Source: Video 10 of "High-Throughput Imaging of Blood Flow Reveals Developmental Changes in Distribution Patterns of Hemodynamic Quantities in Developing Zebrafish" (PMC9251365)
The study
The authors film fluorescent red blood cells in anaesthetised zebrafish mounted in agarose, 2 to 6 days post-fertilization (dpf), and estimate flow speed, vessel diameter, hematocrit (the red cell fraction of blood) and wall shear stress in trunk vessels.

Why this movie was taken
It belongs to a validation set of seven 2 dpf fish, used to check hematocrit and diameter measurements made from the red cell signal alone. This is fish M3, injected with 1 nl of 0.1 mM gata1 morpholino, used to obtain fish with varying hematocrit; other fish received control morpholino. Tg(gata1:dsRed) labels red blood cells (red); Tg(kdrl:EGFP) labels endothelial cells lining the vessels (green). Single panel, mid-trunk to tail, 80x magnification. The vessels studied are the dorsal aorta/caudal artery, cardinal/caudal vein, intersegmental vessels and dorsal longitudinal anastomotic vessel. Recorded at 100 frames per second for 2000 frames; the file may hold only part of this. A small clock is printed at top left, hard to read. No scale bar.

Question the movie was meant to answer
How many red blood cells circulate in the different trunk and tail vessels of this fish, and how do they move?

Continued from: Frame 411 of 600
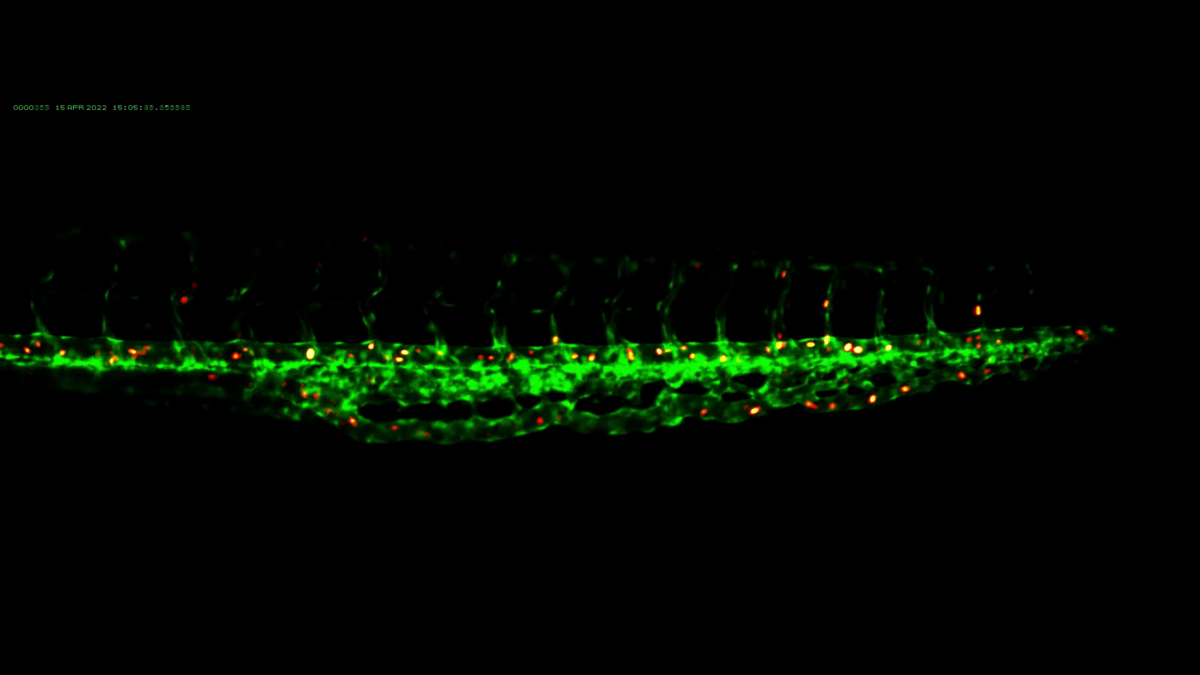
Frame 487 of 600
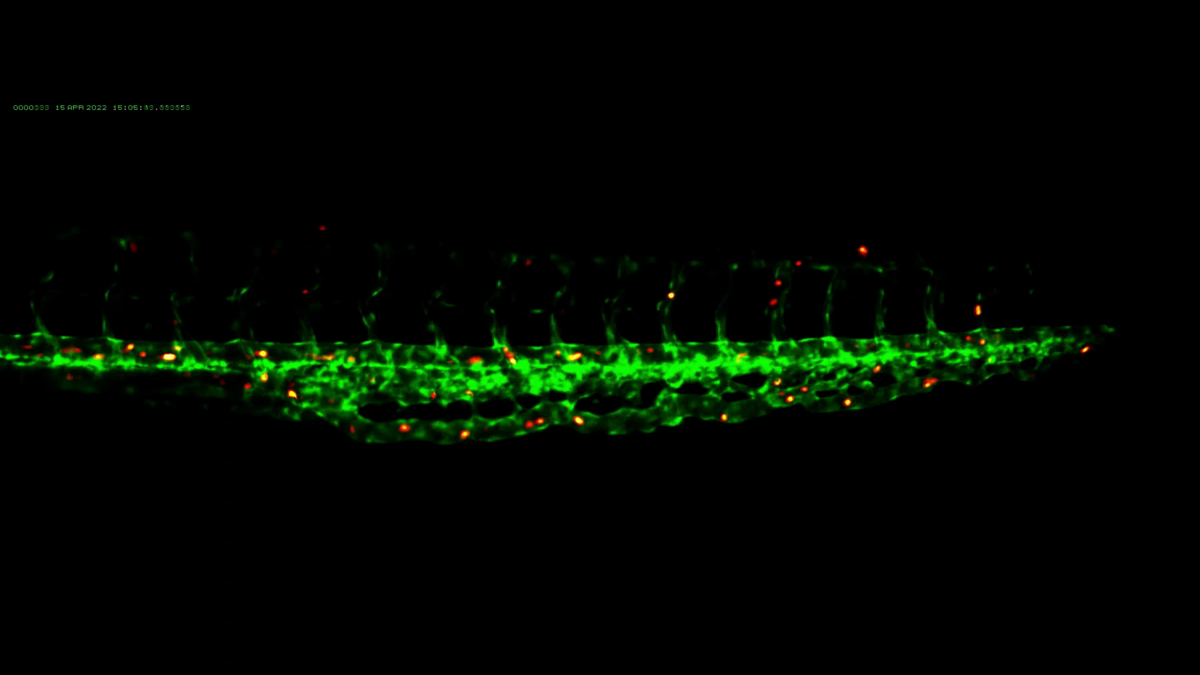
A red cell is held in the last intersegmental vessel that carries cells. After its earlier climb it stays at one height, elongated along the vessel, throughout this interval of about eight heartbeats, while caudal artery cells keep surging below it. Trunk vessels form from head to tail, so this young branch may be narrow or poorly connected dorsally; adhesion would look the same. It adds to local hematocrit but carries no cell flow.

The circuit a few somites headward stays active. Cells rise from the mouth of the arterial branch to its top, and cells keep stepping down the venous neighbour. Others reach this drain from the opposite side: they climb an arterial branch further headward, then run tailward along the anastomotic vessel, two of them close together, before turning down. At the end another cell is climbing that headward branch. One venous branch thus collects from arteries on both sides.

The cell once held above the anterior plexus has left, and the fainter cell that swayed behind it soon descends the branch. This timing supports the view that the first cell had plugged the vessel. Some cells travel above the labelled anastomotic vessel, probably in its contralateral, out-of-focus partner.

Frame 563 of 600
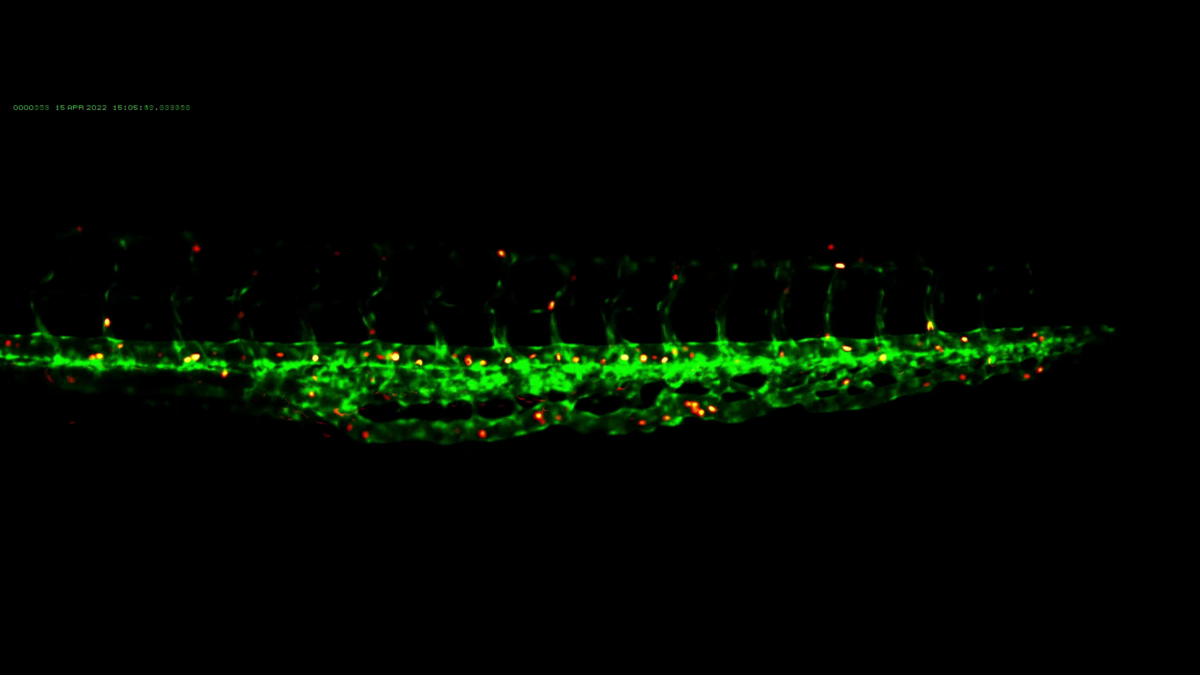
The red cell in the last cell-carrying intersegmental vessel has come free, about four seconds after it stopped. It holds its height at first, creeps upward, then climbs and leaves the branch headward along the anastomotic vessel. The young branch is therefore open dorsally, and a tight fit with a weak pressure gradient now explains the delay better than a dead end or firm adhesion.

Its headward neighbour is fed by the artery: two cells climb it in succession and enter the anastomotic vessel. A third then lodges at its mouth and stays there to the end of the interval, so inflow has paused. The venous branch a few somites headward keeps draining, but holds two cells, then three, two, none and two again. Near mid-tail, a cell creeps just inside another arterial mouth for more than a second before it starts to climb, as one did there at the start of the recording. Slow entry at branch mouths is therefore a recurring delay.

Clusters also form in the caudal artery and later in the ventral plexus, so sparse cells still reach each vessel in bursts.

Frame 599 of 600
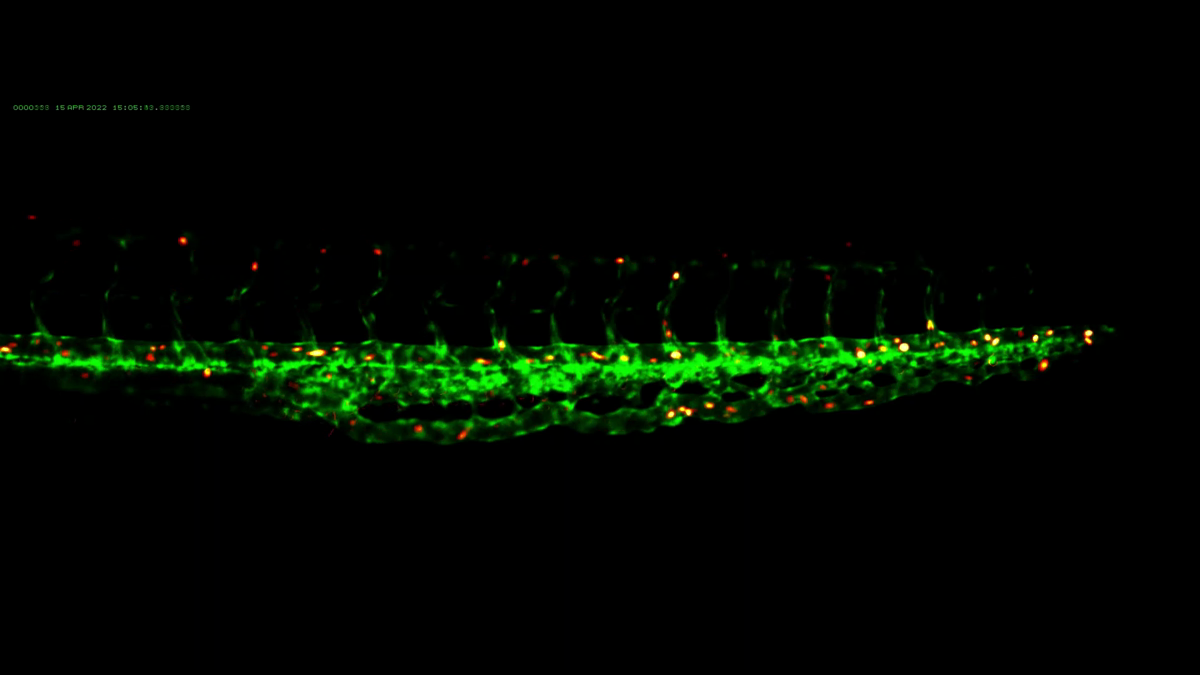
The second-last cell-carrying intersegmental vessel has stalled while the wider loop keeps flowing. The red cell that lodged at its arterial mouth in the last interval sits there throughout, with none seen higher up, probably held by the narrow entrance or by weak wall contact. Earlier stalls resolved; this one has lasted almost two seconds and does not before the recording ends.

A few somites headward, the venous branch still drains as cells drift headward in the anastomotic vessel and appear to turn down it. In the anterior trunk, a cell at a branch mouth is followed by one at the top, which lingers and then glides headward, so this branch is probably arterial.

A pair reaches the arterial turn at the tail tip while a cluster occupies the ventral plexus. Circulation thus remains complete but uneven, with most cells in the axial vessels and only occasional ones in the branches. About 70 to 85 cells are visible, roughly half as many as in two control-morpholino fish filmed the same way and far more than the handful in a strongly depleted gata1 morphant. The sparseness therefore fits partial gata1 knockdown, although fish also differ individually. The wavy lines keep to fixed vessel edges without a heartbeat rhythm, so they are probably image jitter rather than blood.

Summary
The heart drives sparse dsRed-labelled red cells tailward in the dorsal aorta and caudal artery; they turn at the tail tip and return headward through the ventral plexus. Arterial intersegmental vessels lift single cells to the dorsal anastomotic vessel, where they run headward or tailward to the nearest venous branch. The printed clock gains a second every 30 frames, so the file spans 20 s, the full 2000-frame recording, and the heart beats about three times a second.

The whole loop carried cells from the start, and climbing and descending branches were separable by frames 99–139. Arterial cells crept and surged with every beat, about ten frames apart. Above the anterior plexus a cell waited at a junction (145–179), dropped, stopped low in its venous branch from about 197, crept from about 320 and reached the axial vessels near 410. Another held in the last cell-carrying intersegmental vessel from about 391 to 513, then left dorsally. A third lodged at the second-last branch's mouth from about 543 to the end. A mid-tail arterial mouth delayed cells too, most clearly around frames 15–120. The kdrl:EGFP layer is a still picture, so wall motion cannot be judged.

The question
Largely answered in relative terms. About 70 labelled cells are visible at once (55–102), roughly half in the artery, most others in the plexus, and about nine above the axial vessels. The same count gives about 140–155 in two control fish, 40 in another gata1 morphant and 6 in a strongly depleted one. This fits a moderate reduction, though fish vary. Arterial steps swing about six-fold per beat near the tail; plexus steps swing four- to five-fold just beyond the turn and about two-fold nearer the trunk. Two mid-tail intersegmental positions and the most caudal branch show no passing cells. Exact counts are limited by overlapping left and right vessels, clusters and weak dsRed. Wavy dsRed lines must be excluded: they follow fixed edges without a heartbeat rhythm, so they are probably jitter. Absolute speeds need a scale.

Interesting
First, one red cell can apparently stop a whole branch. While the cell above the anterior plexus was held, a fainter cell behind it swayed with each heartbeat and advanced little; it descended once the first had cleared (197–437), while cells passed in the probable contralateral vessel. Elsewhere, gata1 knockdown narrowed intersegmental vessels without reducing caudal artery flow [PMC10721208], which could favour plugging. However, a control fish also held cells at a branch mouth and in mid-branch, so morphant red cells or vessels are not required. A plasma tracer and lumen diameters at each stall would test whether narrowing is the cause.

Second, cells pause in the anastomotic vessel where branches meet, for two to four beats (145–179), too long for diastole alone. Weak or balanced pressures are a probable cause. Laser-occluding one feeding branch should shift the pause if balance matters.

Third, plexus cells outpace arterial cells about threefold in the slow phase, and their pulse weakens headward. I am fairly confident of the damping; that elastic vessels discharge stored blood is a likely explanation. Simultaneous velocity and diameter traces along artery and vein would test it.

